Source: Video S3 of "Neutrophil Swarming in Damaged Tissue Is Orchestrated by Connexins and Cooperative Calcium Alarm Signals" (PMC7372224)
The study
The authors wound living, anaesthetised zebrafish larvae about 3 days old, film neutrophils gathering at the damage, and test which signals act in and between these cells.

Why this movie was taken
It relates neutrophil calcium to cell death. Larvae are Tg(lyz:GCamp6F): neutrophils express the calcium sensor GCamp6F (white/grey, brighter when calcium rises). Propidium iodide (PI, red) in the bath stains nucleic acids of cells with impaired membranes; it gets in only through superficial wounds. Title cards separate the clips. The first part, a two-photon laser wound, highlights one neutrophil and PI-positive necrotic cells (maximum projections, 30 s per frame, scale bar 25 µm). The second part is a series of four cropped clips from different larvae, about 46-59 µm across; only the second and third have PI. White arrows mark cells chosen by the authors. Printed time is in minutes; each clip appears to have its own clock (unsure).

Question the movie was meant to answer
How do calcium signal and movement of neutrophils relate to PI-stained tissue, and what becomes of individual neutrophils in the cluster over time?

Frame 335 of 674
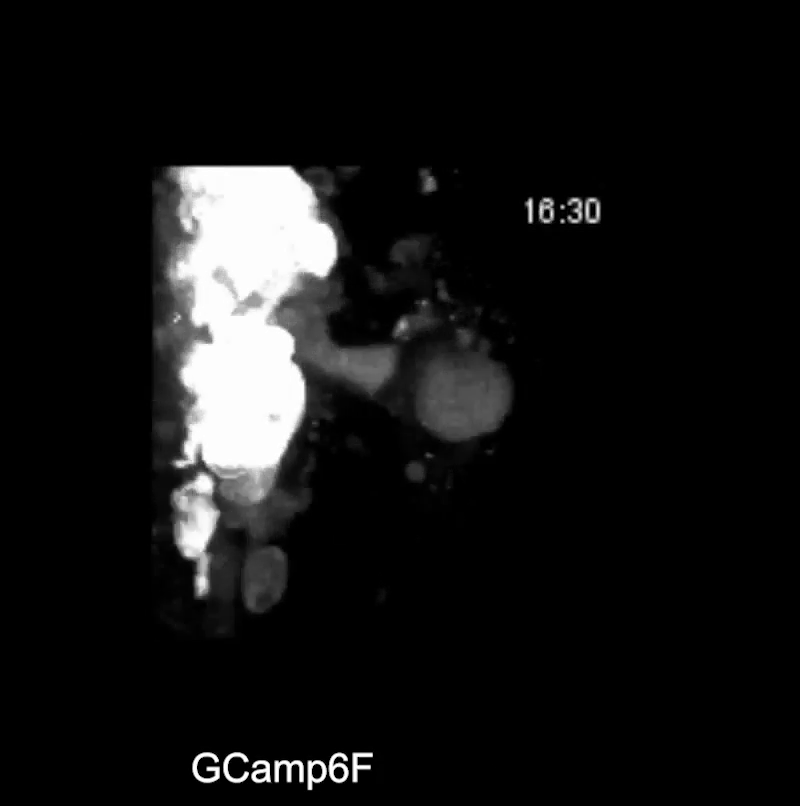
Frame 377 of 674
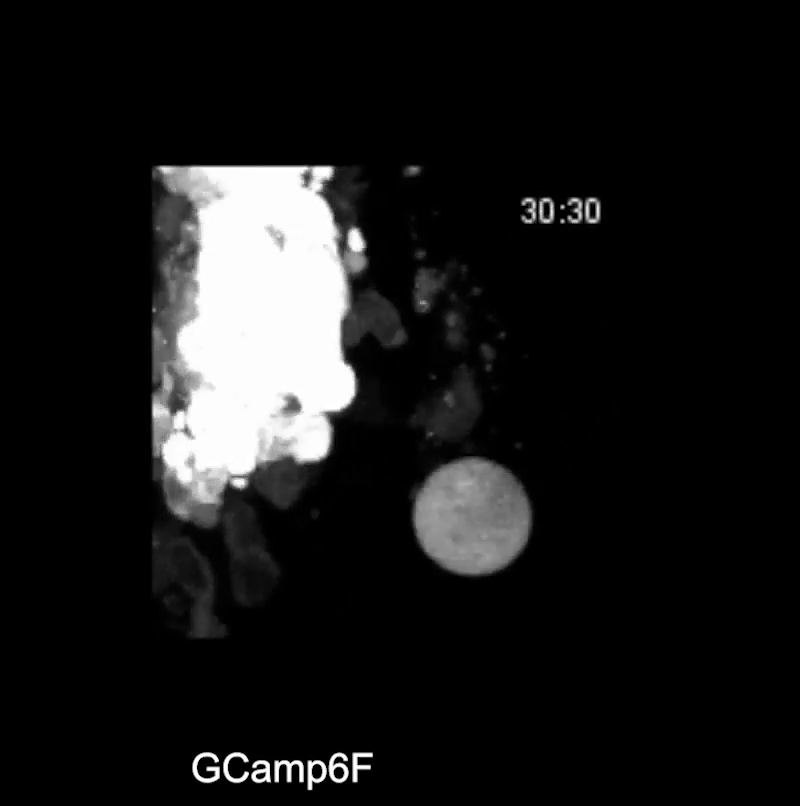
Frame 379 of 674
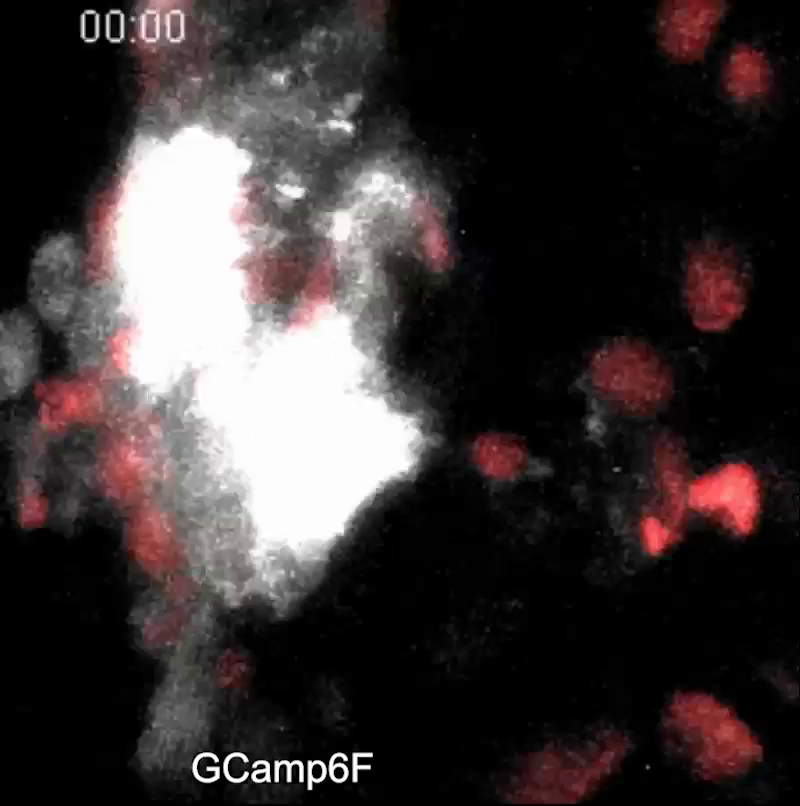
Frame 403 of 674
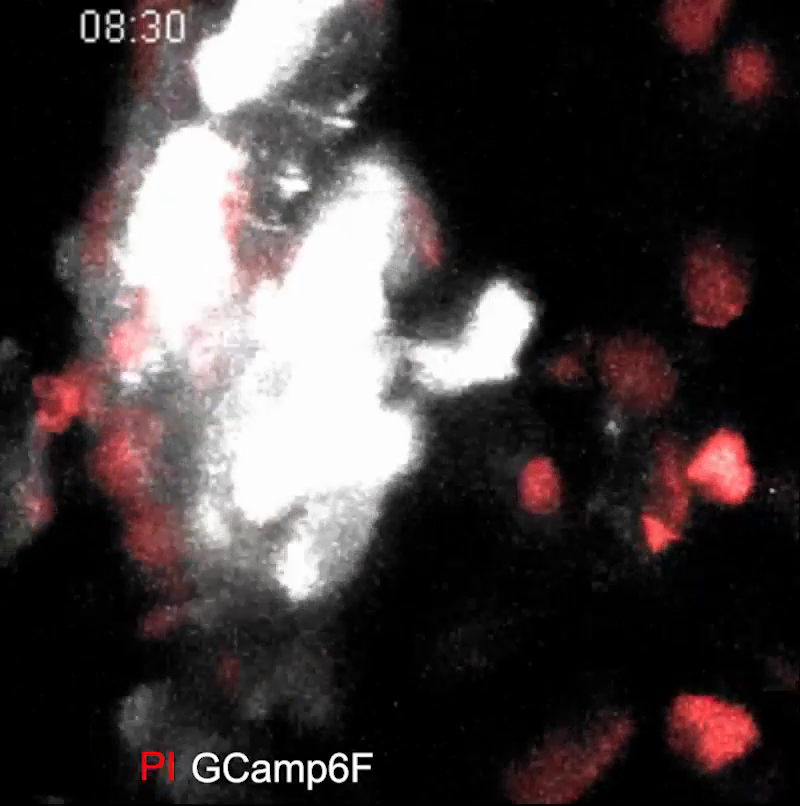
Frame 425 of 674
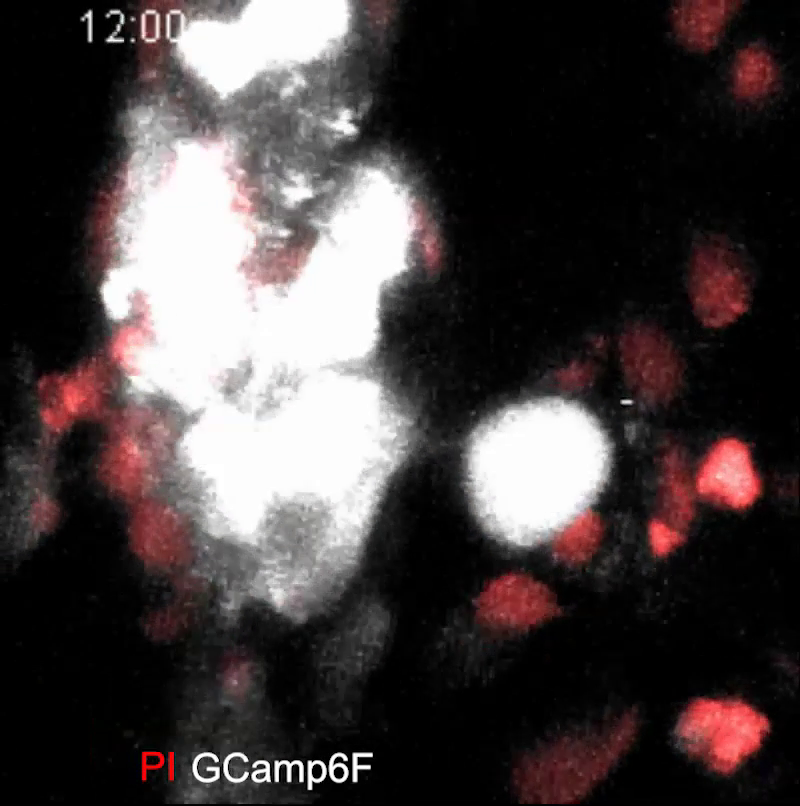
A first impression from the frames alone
A swollen neutrophil goes almost dark, then regains calcium in the same place. Seen: at 24:30 the sphere is only a faint outline, and at 30:30 it is evenly bright at matching position and similar size. The intermediate frames described in note 9 put the fall at more than tenfold and the return within about a minute at 27:30. Dilution or sensor leakage could not reverse like this. Inference: the membrane was still closed and could hold a calcium gradient, so the cell was swollen but not dead. Loss of GCamp6F alone would then miscount such cells as lysed, and a pre-lytic state with working calcium extrusion, or partial membrane repair, may exist.

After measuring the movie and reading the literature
A faded swollen neutrophil may light up again
In one of eight fading spheres followed in a zebrafish wound movie, a ballooned neutrophil (or a balloon shed by one) faded about sixteenfold, stayed visible as a faint disc for about three minutes and was then clearly replaced on the same spot by a bright disc, but the projected movie cannot show that it was the same object.

The tests that would settle this could not be run: no raw z-stack, no frame at 27:00, no calcium-insensitive marker, and no PI in this larva. What follows is one object, 1 of 8 fading spheres that I could follow.

Neutrophils leaving this wound cluster balloon into smooth spheres. In clip 1 one sphere is bright at 22:00 (mean 117), dims to about 7 by 25:30-26:30 and reads 102 at 27:30 and 135 at 30:30. During the dim minutes a complete, stationary disc remains. The bright disc is centred about 0.3 µm from it and has a similar, slightly larger outline that becomes rounder. A neighbouring remnant and the cluster do not change at the switch, so it is not a display effect. The dim disc is sharp-edged and centre-dark, which argues against a sphere drifting out of the stack.

Whether it is the same body is open. The bright disc covers the dim one, so a second sphere lying over it would look alike, and signal left outside was only debris. Interior texture failed as a fingerprint, since rotated controls matched as well, and texture did not link the first bright frame to the dim disc either. The spot itself went from 0 to 122 between 21:00 and 22:00, so full-size bright spheres do arrive here between decoded frames. Of the eight spheres, six did not return while followed; one more, from 16:30, dimmed to a faint disc, was bright at 21:00 and faint again at 22:00, which a passing cell explains. On the other side, no approach is seen at 26:30 and the near-concentric fit would be a coincidence. I put the same-object reading at 50% and overlay at 40%.

If it is the same object, sensor had been retained and the dimming was largely reversible. Nothing here shows a closed membrane, working extrusion, repair or viability; the last rise may be terminal calcium entry, and the body may be a shed balloon (PMC8298094).

The source paper describes signal loss followed by PI uptake and ejection, shows one such cell in Fig S2F and plots PI counts in S2G,H. Fig 3 does not show recovery. The worry that GCaMP loss alone miscounts deaths is therefore not supported for those plots. Repeated calcium entry through reversible gasdermin D pores is known in cultured cells (PMC8748731). What would be new is a second rise in one swollen object at a neutrophil swarm in a living larva. Sixteen sampled frames of each of two other movies showed none.

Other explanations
1. Another bright sphere arriving over the faint one, about 40%. FOR: several spheres leave through this site; one arrived here between 21:00 and 22:00; at 20:30-22:00 a faint disc was covered by a bright sphere and faint again afterwards, readable as a passing cell. AGAINST: near-concentric fit, similar outline, no approach seen. UNTESTABLE here: the bright disc hides the whole faint body; the signal left outside it is static debris.
2. Leaving and re-entering the stack, about 5%. AGAINST: sharp edge, centre-dark disc, steady debris. A fuzzy sphere in clip 2 at fr 439 could be such a case.
3. Display scaling, splice, bleaching or another artefact, under 5%. AGAINST: local and cluster controls steady.
4. Nature of the object: a whole cell or a cytoplasmic balloon as in PMC8298094. Not decided; some spheres here have stalks, while one in clip 2 leaves a PI+ nucleus.
5. pH or other sensor change in place of calcium: not excluded.

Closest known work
PMC7372224 (source, opened): same cells, swelling, ejection, signal loss then PI; no recovery mentioned.
PMC8298094 (opened by passages), nearest for the object: swarming zebrafish neutrophils release balloon-like structures and debris loses fluorescence; GFP reporter, no rebrightening found in the passages read.
PMC8748731 (opened by passages), nearest for the mechanism: gasdermin D pores open and close over tens of seconds with whole-cell calcium fluctuations in cultured cells.
PMC6294780 (opened by passages): macrophage pyroptosis, swelling before rupture.
PMC7895973 and PMC12501301 (abstracts only): membrane-hole closure timed by calcium; reversible gasdermin pores.
Left as new, if identity holds: one swollen object at an in vivo neutrophil swarm with a second GCaMP rise after a minutes-long dim phase.

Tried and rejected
- Interior texture as fingerprint: came out against use, no better than rotated nulls.
- Residual faint disc beside the bright one as proof of two cells: static debris.
- Defocus from edge width and radial profile: not supported.
- 20:30-21:00-22:00 dark-bright-dark as a repeat: ambiguous.
- Clip 4 upper sphere (2 to 75): no earlier bright phase there, so no recovery; later fade is followed by a shifted body.
- Clip 4 lower disc (31 to 253): no earlier bright phase of the sphere established and cells cross it.
- Clip 3 fixed mask: misplaced, discarded.
- Opening the main file for 27:00: not offered.

